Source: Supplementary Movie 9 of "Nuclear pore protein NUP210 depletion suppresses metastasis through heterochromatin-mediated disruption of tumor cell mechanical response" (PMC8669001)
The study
The authors remove or reduce NUP210 in mouse and human breast cancer cell lines and test what this does to chromatin, gene expression, cell behaviour and metastasis in mice.

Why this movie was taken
It is one of a set of three random-migration movies of 4T1 mouse mammary tumour cells (a control-guide line and two Nup210 knockout clones). This one shows the CRISPR/Cas9 Nup210 knockout clone KO-N13. Cells were seeded sparsely in 96-well polystyrene plates, to stay subconfluent, and incubated for 1 h in complete medium with Hoechst 33342, a DNA dye. Only nuclei are visible (white on dark); cell bodies and edges are not labelled. Single panel, 20x objective, 37 °C and 5% CO2, one image every 12 min, printed clock from 0.0 to 24.2 hours. Scale bar 20 µm. No drug or wound is described for this assay.

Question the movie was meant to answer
How do cells lacking NUP210 move over about a day, as followed by their nuclei, for comparison with control cells filmed the same way?

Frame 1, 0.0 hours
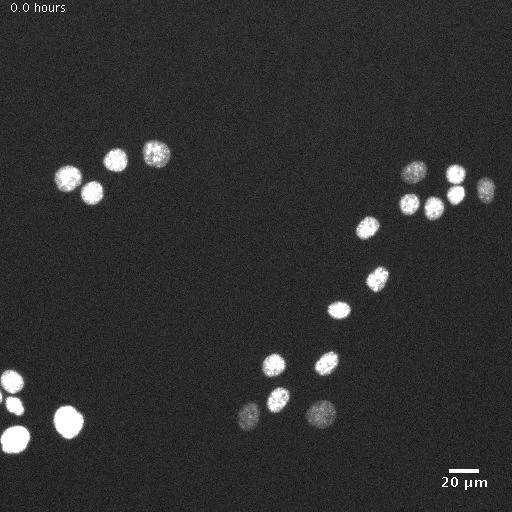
These are 4T1 mouse mammary tumour cells lacking NUP210, a membrane-spanning nucleoporin that sits in the nuclear envelope at the pore. A 4T1 cell crawls by pushing out actin-rich protrusions, gripping the substrate through integrin adhesions and contracting its rear with myosin. The nucleus is carried along because LINC complexes tie its envelope to the cytoskeleton, so its path stands in for the cell's. Losing NUP210 could alter migration through that nuclear coupling or through changed expression of adhesion and motility genes; tracking alone cannot separate these, and the comparison needs the control line.

At the start, the cells sit in small loose groups and a straggling chain, with wide empty substrate around them, so most have room to move. About two dozen nuclei are visible, mostly smooth and round to oval. Most are roughly 13–19 µm long, the two most saturated ones in the lower-left group about 22–23 µm, and none is clearly in mitosis. Where the signal is not saturated, nuclei are speckled with Hoechst-rich spots, probably chromocentres, the clustered AT-rich satellite DNA typical of mouse nuclei. Staining differs widely between neighbours, probably through uneven dye uptake or efflux as well as DNA content; the large, saturated pair may be polyploid or in G2. Speed and persistence cannot yet be judged.

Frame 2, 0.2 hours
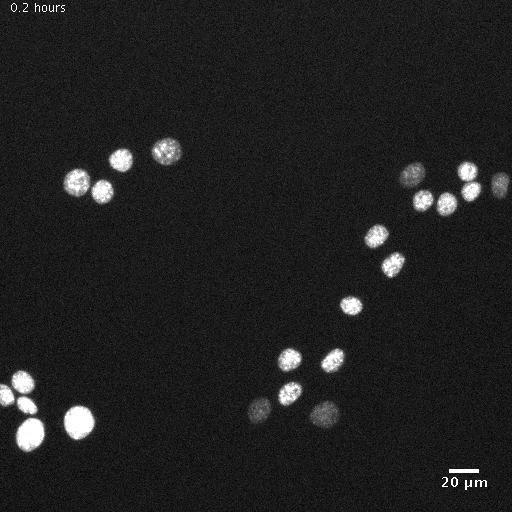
The NUP210-knockout cells are already crawling, and each is moving in its own direction. Nearly every nucleus in all the groups shifts the same way by about 7–8 µm. Cells that far apart are unlikely to coordinate like this, so most of it is probably stage or plate drift, and only movement relative to neighbours counts as migration.

By that measure, two cells in the middle of the chain close on each other, the gap between their nuclear centres falling from roughly 36 to 23 µm in 12 min. Each covers about 8 µm, consistent with actin-driven protrusion and myosin contraction carrying the nucleus along. The dim nucleus in the upper-right group moves about as far against the common shift, while the brighter cells beside it largely keep their spacing. Motility therefore already varies between cells of this one clone. One interval cannot show persistence, or whether the approaching pair are attracted to each other. The nuclei stay intact, and no division has begun.

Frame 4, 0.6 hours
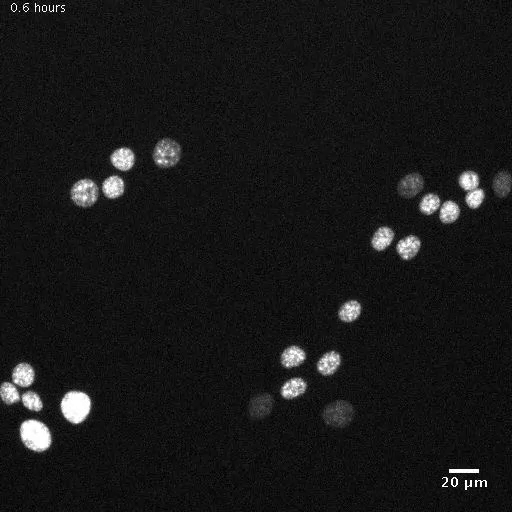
The knockout cells are now crawling individually, and this interval shows it cleanly. Two cells of the upper-left group hardly move while their neighbours each travel about 8–9 µm in diverging directions. The earlier common shift is gone, which fits stage drift.

The most motile cell is the lower member of the approaching pair. Its nucleus covers about 15 µm in 24 min, keeping its heading but slowing from roughly 10 µm to 5–6 µm per step. It ends beside its partner, their centres about 19 µm apart, as both advance. That is short-term persistence, probably from a stable actin-rich front; the slowing could reflect contact with the partner, but cell edges are unseen.

In the lower-left group, one large nucleus swings its long axis from near-vertical through horizontal to the opposite tilt. Cytoskeletal forces probably rotate it, although reshaping could look similar. Hoechst dims broadly, probably through bleaching or dye loss rather than DNA change. No cell has divided.

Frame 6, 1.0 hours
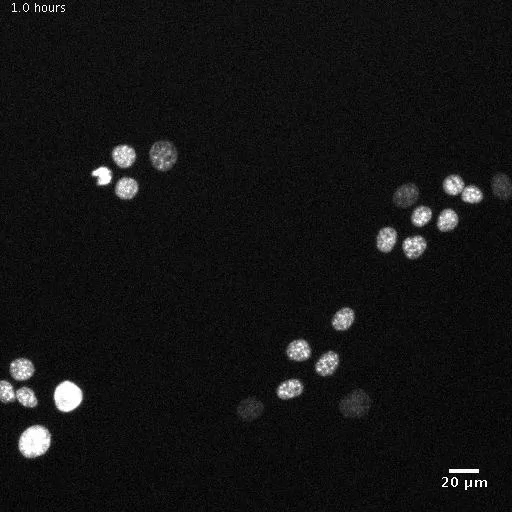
One NUP210-knockout cell in the upper-left group has probably entered mitosis. At 0.8 hours its large nucleus was still round and speckled. Twelve minutes later it is gone, and a compact, very bright, notched body about 13 µm across lies between its neighbours, probably condensed chromosomes in prometaphase after nuclear envelope breakdown. The roughly 19 µm jump fits a cell retracting and rounding up better than crawling. Apoptotic condensation could look similar; a metaphase plate and two daughters would settle it.

The other cells keep crawling independently. The large dim cell below the chain is now the fastest interphase cell, covering about 13 µm over the 24 min on a steady heading, while the other dim cell moves off the opposite way. The pair that approached earlier stays about 20 µm apart, and its lower member slows to roughly 2 µm per step, which supports contact slowing it, though cell edges remain unseen.

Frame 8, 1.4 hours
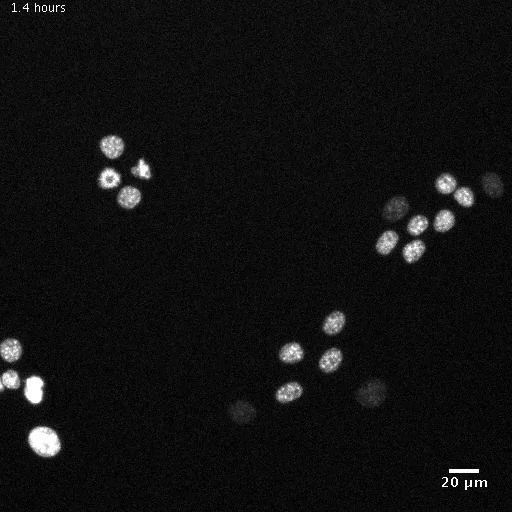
Three NUP210-knockout cells now appear to be in mitosis, though none has clearly separated its chromosomes. The first, in the upper-left group, rearranges its compact chromatin into a fringed ring around a dark centre by 1.2 hours, and still holds it at 1.4. This fits a prometaphase rosette or metaphase plate seen end-on, with arms pointing outward around the spindle, and argues against apoptosis.

Its large, dim neighbour keeps an intact nucleus until 1.2 hours, then collapses into a small, bright, irregular mass, probably prometaphase. In the lower-left group, one saturated nucleus becomes lobed, then a dense, pinched body about 11 by 18 µm, displaced roughly 22 µm. Chromosome condensation with cell rounding is likeliest; early anaphase remains possible. Large nuclei entering division favour G2 over stable polyploidy for these cells.

The large dim cell below the chain keeps its heading, covering another 13 µm. The approaching pair stays together, its nuclear centres still about 18–19 µm apart after an hour, with its lower member taking steps of only 1–2 µm. That still fits contact slowing it, though cell edges remain unseen.

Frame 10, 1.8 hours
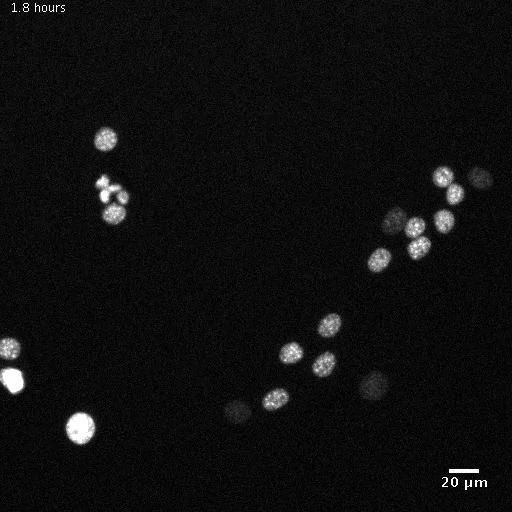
Two NUP210-knockout cells in the upper-left group have separated their chromosomes, the first completed segregation in this movie. At 1.6 hours each holds compact, bar-like chromatin, fitting plates seen nearly edge-on; 12 min later four small bright masses lie together. The spindles have most likely pulled sister chromatids apart in both cells, though which masses are sisters is ambiguous. The first cell took roughly 45 min from condensation, its neighbour about half that, so losing NUP210 does not prevent chromosome segregation here. Cytokinesis is unseen.

In the lower-left group, the pinched body becomes a single straight bar, arguing against the earlier early-anaphase option and for metaphase. It then shifts about 13 µm to the field edge, where overlap with a neighbour or a hidden daughter cannot be excluded.

The large, saturated interphase cell is now fastest, covering about 25 µm at a steady pace away from its group while its nucleus becomes rounder. The large dim cell below the chain slows to about 5 µm, so fast runs are temporary. The pair in the chain parts, from about 18 to 28 µm in 24 min, mostly because its upper member moves off about 13 µm; their proximity lasted a little over an hour.

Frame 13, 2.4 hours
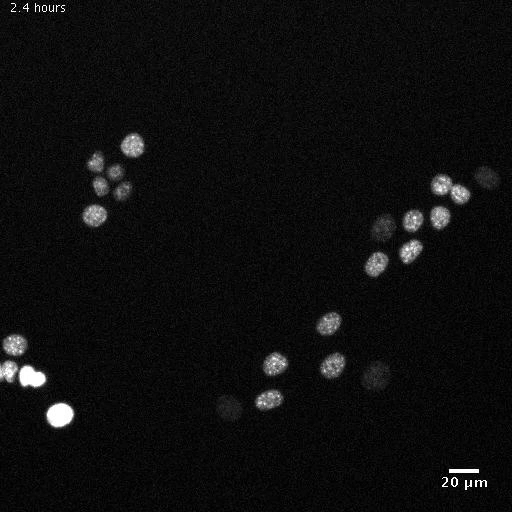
The two dividing NUP210-knockout cells in the upper-left group have finished mitosis. Their four compact masses move apart, dim, and become speckled ovals about 11–14 µm long, which fits chromatin decondensing inside rebuilt envelopes. Such expansion normally requires import through new pores, so pores lacking NUP210 probably support it. Cytokinesis is still only inferred.

In the lower-left group, a speckled neighbour emerges from behind the saturated mitotic cell, confirming the suspected overlap. That cell's chromatin is now two unequal, touching lobes, their centres about 10 and then 8 µm apart. Segregation with daughters close together is likely, but saturation could hide a bridge or a single lobed nucleus.

The other saturated cell reverses, travelling about 16 µm back toward its group as its nucleus shrinks and brightens, possibly early condensation. Two neighbours in the lower chain separate from about 23 to 38 µm, and the interphase cells flanking the new daughters move in opposite directions, so migration remains individual.

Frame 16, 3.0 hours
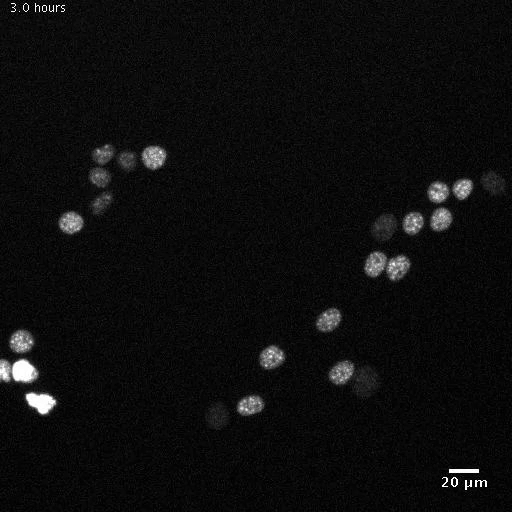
The second saturated NUP210-knockout cell in the lower-left group has probably entered prometaphase. It crawls about 15 µm toward its group with an intact oval nucleus until 2.8 hours, then its chromatin becomes a jagged mass, probably after envelope breakdown. The shrinkage noted at 2.4 hours was not early condensation, since the nucleus re-expanded by 2.6.

Its saturated neighbour now weakens the segregation reading. Its two lobes merge instead of parting, leaving one rounded, slightly uneven body about 18 µm across. Mitotic exit with failed segregation or cytokinesis is possible, but two re-expanding daughter nuclei could simply overlap; saturation hides any boundary.

In the upper-left group, the four daughters stay speckled and spread apart; one travels about 16 µm as its nucleus elongates, showing motility soon after division. The two flanking interphase cells also travel about 16 µm, in different directions. In the chain, one cell closes to about 15 µm from a nearly stationary neighbour, so the knockout cells are gathering and dispersing at once.

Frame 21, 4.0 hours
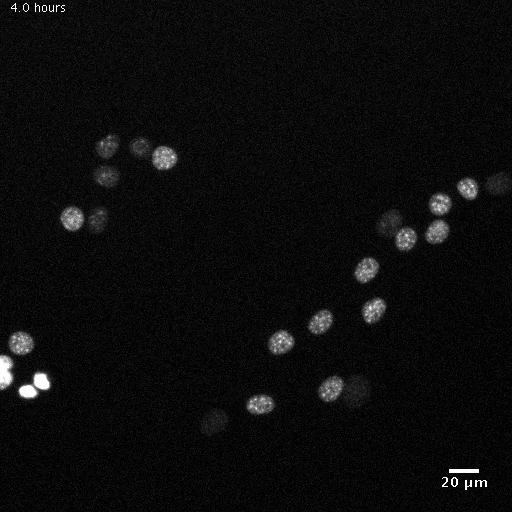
The second saturated NUP210-knockout cell in the lower-left group has segregated its chromosomes. Its jagged chromatin rounds up, shows a faintly darker centre at 3.4 hours (probably a plate seen nearly end-on), then splits within one 12-min interval into two compact masses, about 11 µm apart by 4.0 hours. Roughly 36 min from probable prometaphase to anaphase suggests no lasting checkpoint arrest. Its neighbour again looks notched after drawing toward the field edge, but cropping and overlap with the speckled nucleus there still prevent telling two daughters from one lobed nucleus.

In the upper-left group, several daughter nuclei have grown to about 16–17 µm, fitting continued early-G1 import and swelling. One daughter reaches a nearly stationary interphase cell, then turns alongside it as its nucleus rounds, possibly a contact response.

In the chain, the closely spaced pair separates to about 28 µm: one cell travels about 33 µm on a steady heading, slowing late. That is the longest persistent run so far, so this close contact was temporary too.

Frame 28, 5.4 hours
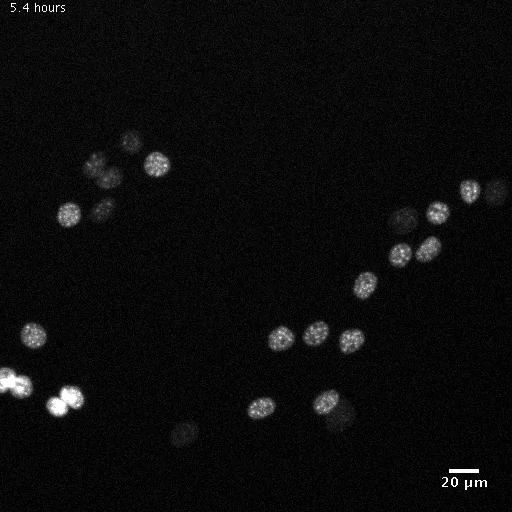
The two late mitoses in the lower-left group are being completed, and both appear to have yielded two nuclei. The second saturated cell's chromatin masses swell from about 11 by 8 µm to rounded nuclei 13–15 µm across, with texture returning by 5.4 hours, fitting decondensation and early-G1 import. These daughters stay about 11 µm apart while travelling roughly 22 µm together, perhaps still joined by a midbody or cell contacts. Their notched neighbour shifts into view as two rounded, speckled nuclei, clear of the other speckled cell. This favours successful segregation over the failed segregation considered at 3.0 hours, but a binucleate cell remains possible.

Elsewhere the knockout cells keep crawling individually. One chain cell covers about 25 µm steadily toward two slower neighbours, forming a row spaced at about 24 µm. A dim cell leaves the chain at similar speed. In the upper-left group, two dim daughters close to about 13 µm, while another separates from the interphase cell it had met, so that contact was brief.

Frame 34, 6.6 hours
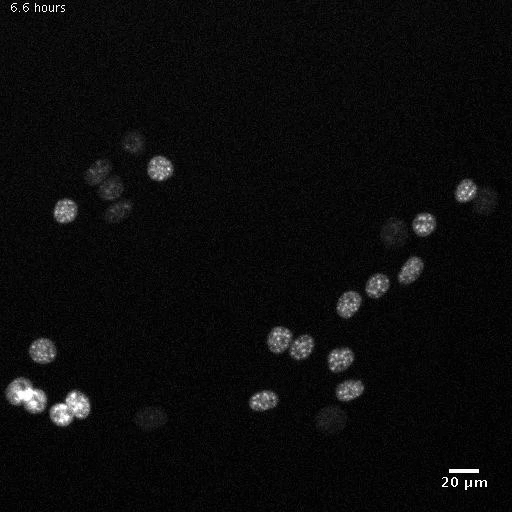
The daughter nuclei of both lower-left mitoses continue early-G1 growth, but neither pair separates. The later pair swells from about 13–15 to 16–19 µm and regains clear chromocentre texture; its axis swings towards vertical by 6.0 hours and then back, with centres staying about 12–13 µm apart. The other pair still touches or overlaps while travelling about 12 µm. The upper-left daughters parted sooner, so binucleate cells after failed cytokinesis become more plausible for both pairs, though sisters in contact or joined by a midbody would look the same.

In the chain, three neighbouring knockout cells move about 17–26 µm in the same direction and become a row. Cells elsewhere stand still or move oppositely, so this is not drift; contact guidance between neighbours or chance could explain it. The lower-left dim cell lingers until about 6.0 hours, then turns and runs at about 11 µm per step, probably after repolarising. No new mitosis appears.

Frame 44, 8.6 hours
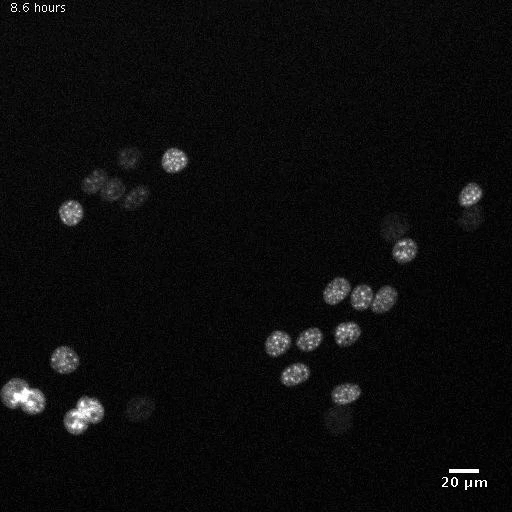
The NUP210-knockout cells of the chain are gathering into a compact cluster. The trailing member of the row covers about 26 µm, half of it in the first 24 min, then stalls by 7.6 hours about 15 µm from its neighbour. The three remain closely packed, in contrast to the earlier brief contacts. Contact inhibition of movement or cell–cell adhesion could hold them, but cell edges are unseen. A lower cell travels about 27 µm towards the chain, while the cell at its foot barely moves.

In the lower-left group, both mitotic pairs keep travelling or lingering as units. The later pair moves about 10 µm, and its nuclei go from touching to overlapping, brighter where they superimpose. More than 4 h after segregation, a persisting midbody becomes less likely; a binucleate cell or overlapping sisters remain possible. Their speckled neighbour idles until about 7.6 hours, then crawls about 15 µm away, and the fast dim cell slows greatly, so motility is intermittent. No new mitosis appears.

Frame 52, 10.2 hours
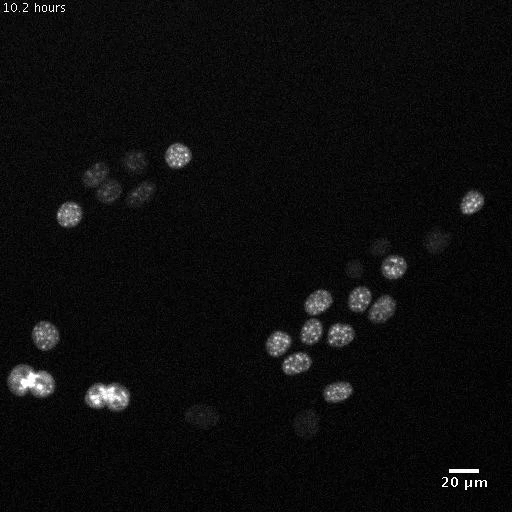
A dim NUP210-knockout cell at the upper end of the chain divides and its daughters part promptly. Its large nucleus is intact at 8.8 hours, is a small, brighter, elongated mass by 9.2, and by 9.4 is two compact bodies about 14 µm apart. That puts condensation and segregation within roughly 36 min. By 10.2 hours two dim nuclei, about 12–13 µm across, lie some 24 µm apart, fitting decondensation and separate movement after cytokinesis.

Neither lower-left pair does this. One travels about 20 µm as a unit while swinging to horizontal, and the other about 10 µm, so binucleate cells gain support, though adherent sisters remain possible.

The lower-left dim cell idles until about 9.2 hours, then runs, reaching about 10 µm per step, probably after re-establishing a front. The tight row of three opens as one end cell moves about 15 µm off, so that packing was also temporary, while cells below draw together.

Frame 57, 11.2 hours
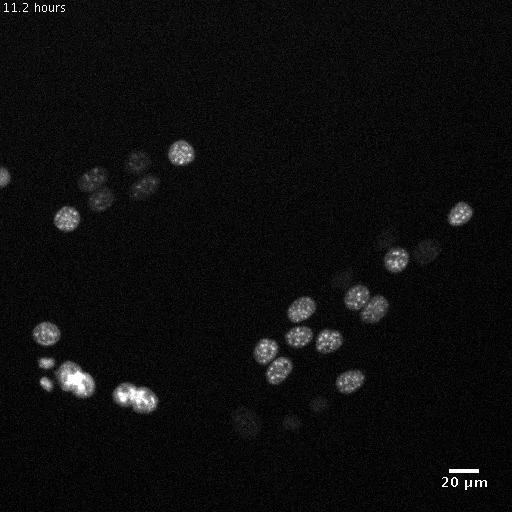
Two more NUP210-knockout cells segregate their chromosomes. The dim cell at the foot of the chain has an intact nucleus at 10.2 hours, condenses by 10.4 and forms a narrow plate by 10.6. At 10.8 two masses lie about 15 µm apart across the plate, as expected for anaphase along the spindle axis, and reach 22 µm by 11.2. A second cell enters beside the lower-left group with compact, bright chromatin that splits into two masses between 10.8 and 11.0. Fast segregation is therefore recurring in this clone.

The adjacent saturated pair stays put until 10.4, then moves about 30 µm away as this cell arrives; contact repulsion or pushing is possible. Both saturated pairs remain united, whereas the upper-chain daughters spread from about 24 to 40 µm, further favouring binucleate cells.

Five lower-chain cells shift about 10 µm together while the cell below them moves oppositely, suggesting local mechanical or contact coupling rather than drift.

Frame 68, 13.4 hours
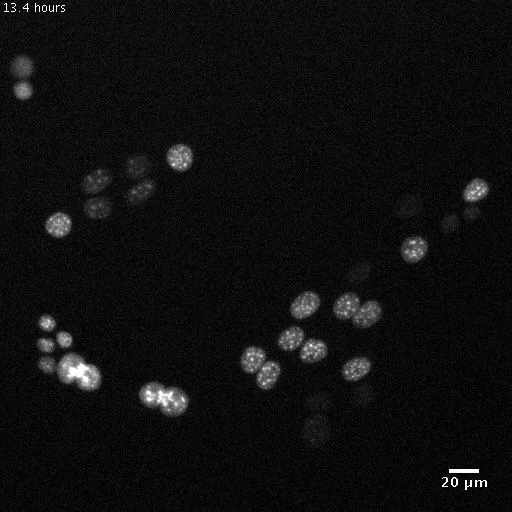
Two more NUP210-knockout cells complete chromosome segregation, again without a visible long arrest. The speckled cell above the lower-left group and a dim upper-chain cell both have intact nuclei at 11.6 hours, compact chromatin at 12.0 and two masses by 12.4. By 13.4 each pair is decondensing, with nuclei about 15–16 µm apart. The lower-left daughters from the 11.0-hour division also remain only about 13 µm apart, so lingering together weakens the case that the saturated pairs are binucleate. One saturated pair idles, then moves about 20 µm as a unit after 13.0 hours.

Below the chain, the large dim cell covers about 46 µm at a fairly steady pace, the longest run yet, while the daughters from the 10.8-hour division travel the same way and spread to about 30 µm. The upper-left group barely moves.

Two round, smooth nuclei enter quickly at the left edge, then stop by 12.4 hours; they may belong to loosely attached cells above focus.

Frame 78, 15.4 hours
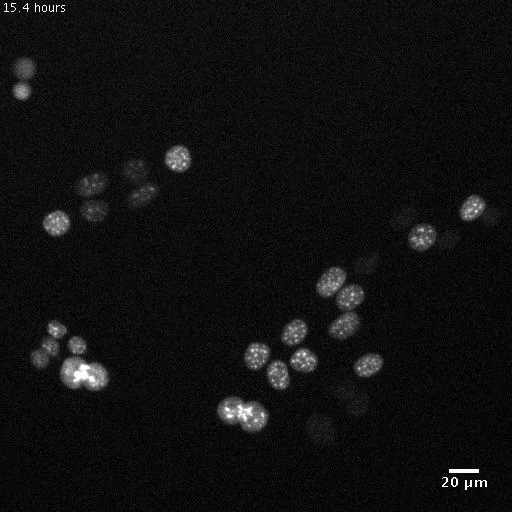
The saturated NUP210-knockout pair in open space makes the fastest run so far, covering about 30 µm in the first 24 min, then slowing and stopping near 14.8 hours, roughly 30 µm from the lower chain. Over some 50 µm of travel its nuclei stay in contact, about 15 µm apart. Nearly 12 hours after segregation, one binucleate cell is now the likelier reading, though tightly adherent sisters are not excluded; contact with chain cells could explain the braking, but edges are unseen.

True sisters elsewhere change spacing. The upper-chain daughters part from about 15 to 32 µm as their nuclei enlarge, consistent with early-G1 growth, while those from the 10.8-hour division converge from about 30 to 12 µm.

A large chain cell travels about 23 µm to a neighbour, and a third cell then slides about 17 µm the other way, so contacts keep being exchanged. The large dim cell stalls after its long run. The upper-left group barely moves, and no new mitosis appears.

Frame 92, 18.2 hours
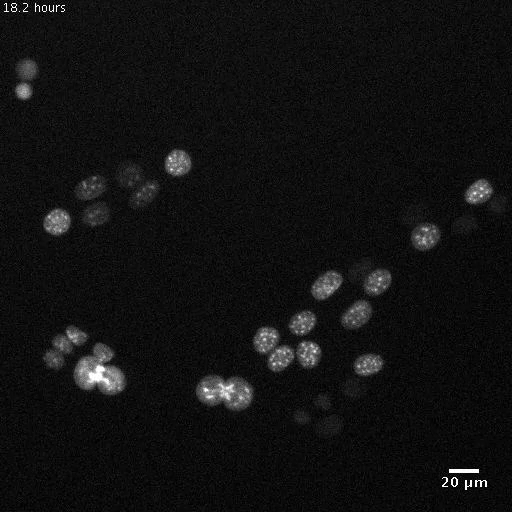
The large dim NUP210-knockout cell below the chain has divided after its long run and stall. Its broad nucleus is intact at 17.2 hours, but by 17.8 two small, condensed masses lie about 14 µm apart, after a narrow plate at 17.6. By 18.2 they are dimmer, rounder and about 17 µm apart, fitting early decondensation. Condensation and segregation within about 36 min matches earlier divisions; cytokinesis is unseen. A dim neighbour crawls about 21 µm past them in the last hour.

The open-space saturated pair reverses away from the chain, moving about 19 µm as a unit. Its centres spread only from about 15 to 17 µm, still favouring a binucleate cell. A dark cleft separated these two nuclei until about 7 hours, so their bright junction fits later overlap better than a chromatin bridge left by anaphase.

In the chain, one cell leaves its neighbour, their spacing rising from 16 to 34 µm. The lower-left group shifts about 8–17 µm together while the upper-left group barely moves, suggesting local coupling. The four small nuclei of the lower-left group remain about 12–14 µm long, perhaps because crowding limits cell spreading.

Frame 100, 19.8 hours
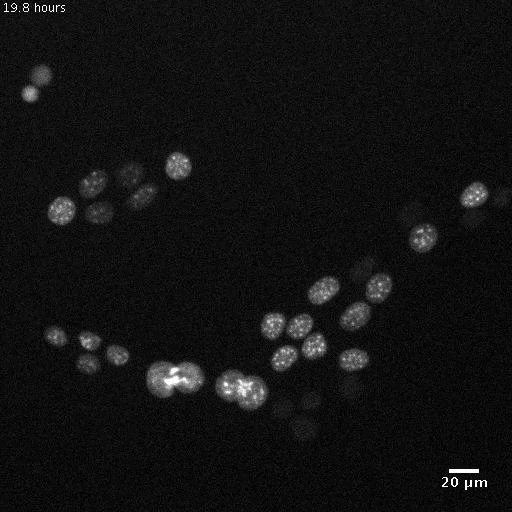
One saturated NUP210-knockout pair breaks out of the lower-left group and migrates about 50 µm toward the other pair. It holds a fairly steady 5–8 µm per 12 min, which suggests a stable actin-rich front. Its nuclei stay joined, with centres about 16–18 µm apart, so their transport as one unit still favours a binucleate cell. The other pair slowly moves about 11 µm back toward the chain while its spacing falls from 18 to 15 µm, so the earlier widening was not separation. Pushing or contact repulsion is possible, but cell edges are unseen.

The smaller cells left behind disperse. Two neighbours go from about 12 to 29 µm apart, and several nuclei broaden to about 15–16 µm, which modestly supports the idea that crowding limited their spreading. The recent dim daughters reach about 15 µm across and stay near each other, consistent with early-G1 nuclear growth. Two chain cells close from about 27 to 18 µm. No new mitosis appears.

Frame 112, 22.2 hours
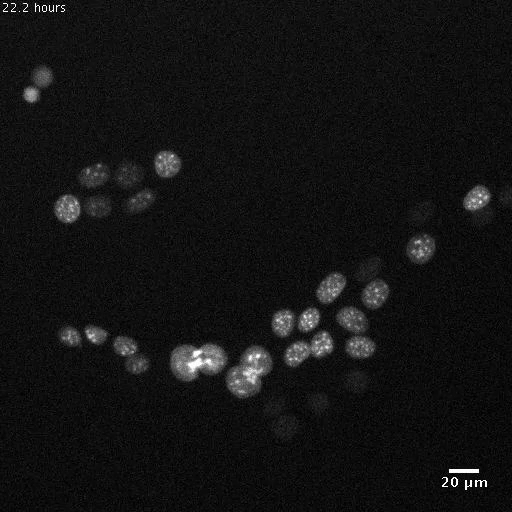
The saturated NUP210-knockout pairs now slow and close on each other and the chain. The newly escaped pair covers only about 20 µm in 2.4 h, roughly 2 µm per 12 min, while the gap between the two pairs' midpoints falls from about 45 to 34 µm. The pair nearer the chain turns through roughly 100° as a unit, fastest between 20.6 and 21.0 hours, with its nuclei staying about 15 µm apart. Cytoskeletal forces turning two nuclei in one cell could do this, though adherent sisters circling each other would look similar.

Four chain cells facing them shift about 6–9 µm away, and some of their nuclei narrow, which may reflect pushing or crowding; cell edges are unseen. A larger chain nucleus swings its long axis through vertical, again probably turned by its cytoskeleton.

Of the small cells left behind, one slides about 32 µm past its neighbour, drawing the four into a line. The upper-left group tightens slightly, and no new mitosis appears.

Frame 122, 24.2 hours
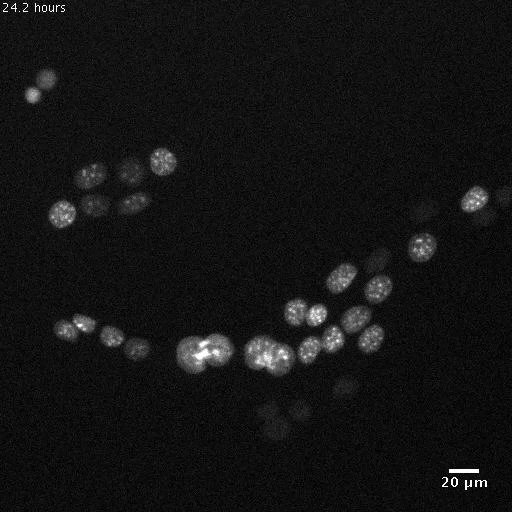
The saturated NUP210-knockout pair beside the chain presses toward it, probably pushing the cells ahead through contact. Its midpoint advances about 17 µm as the pair turns roughly 75°, with centres still about 14–16 µm apart. The nearest chain cells retreat about 6–11 µm the same way, and two chain nuclei swing their long axes toward the same tilt. More distant chain cells barely move and the dim cells below go about 4–13 µm the opposite way, so this is not drift. Shared polarity without pushing remains possible, since cell edges are unseen.

The other pair moves only about 6 µm, so the gap between pairs reopens from 34 to about 43 µm. Both pairs stay united about 20 h after segregation, favouring binucleate cells without proving it.

No new mitosis appears. Over the day this clone both divides and migrates, in intermittent, individual runs with brief contacts and some local coupling; whether losing NUP210 changes its speed or persistence requires the control line.

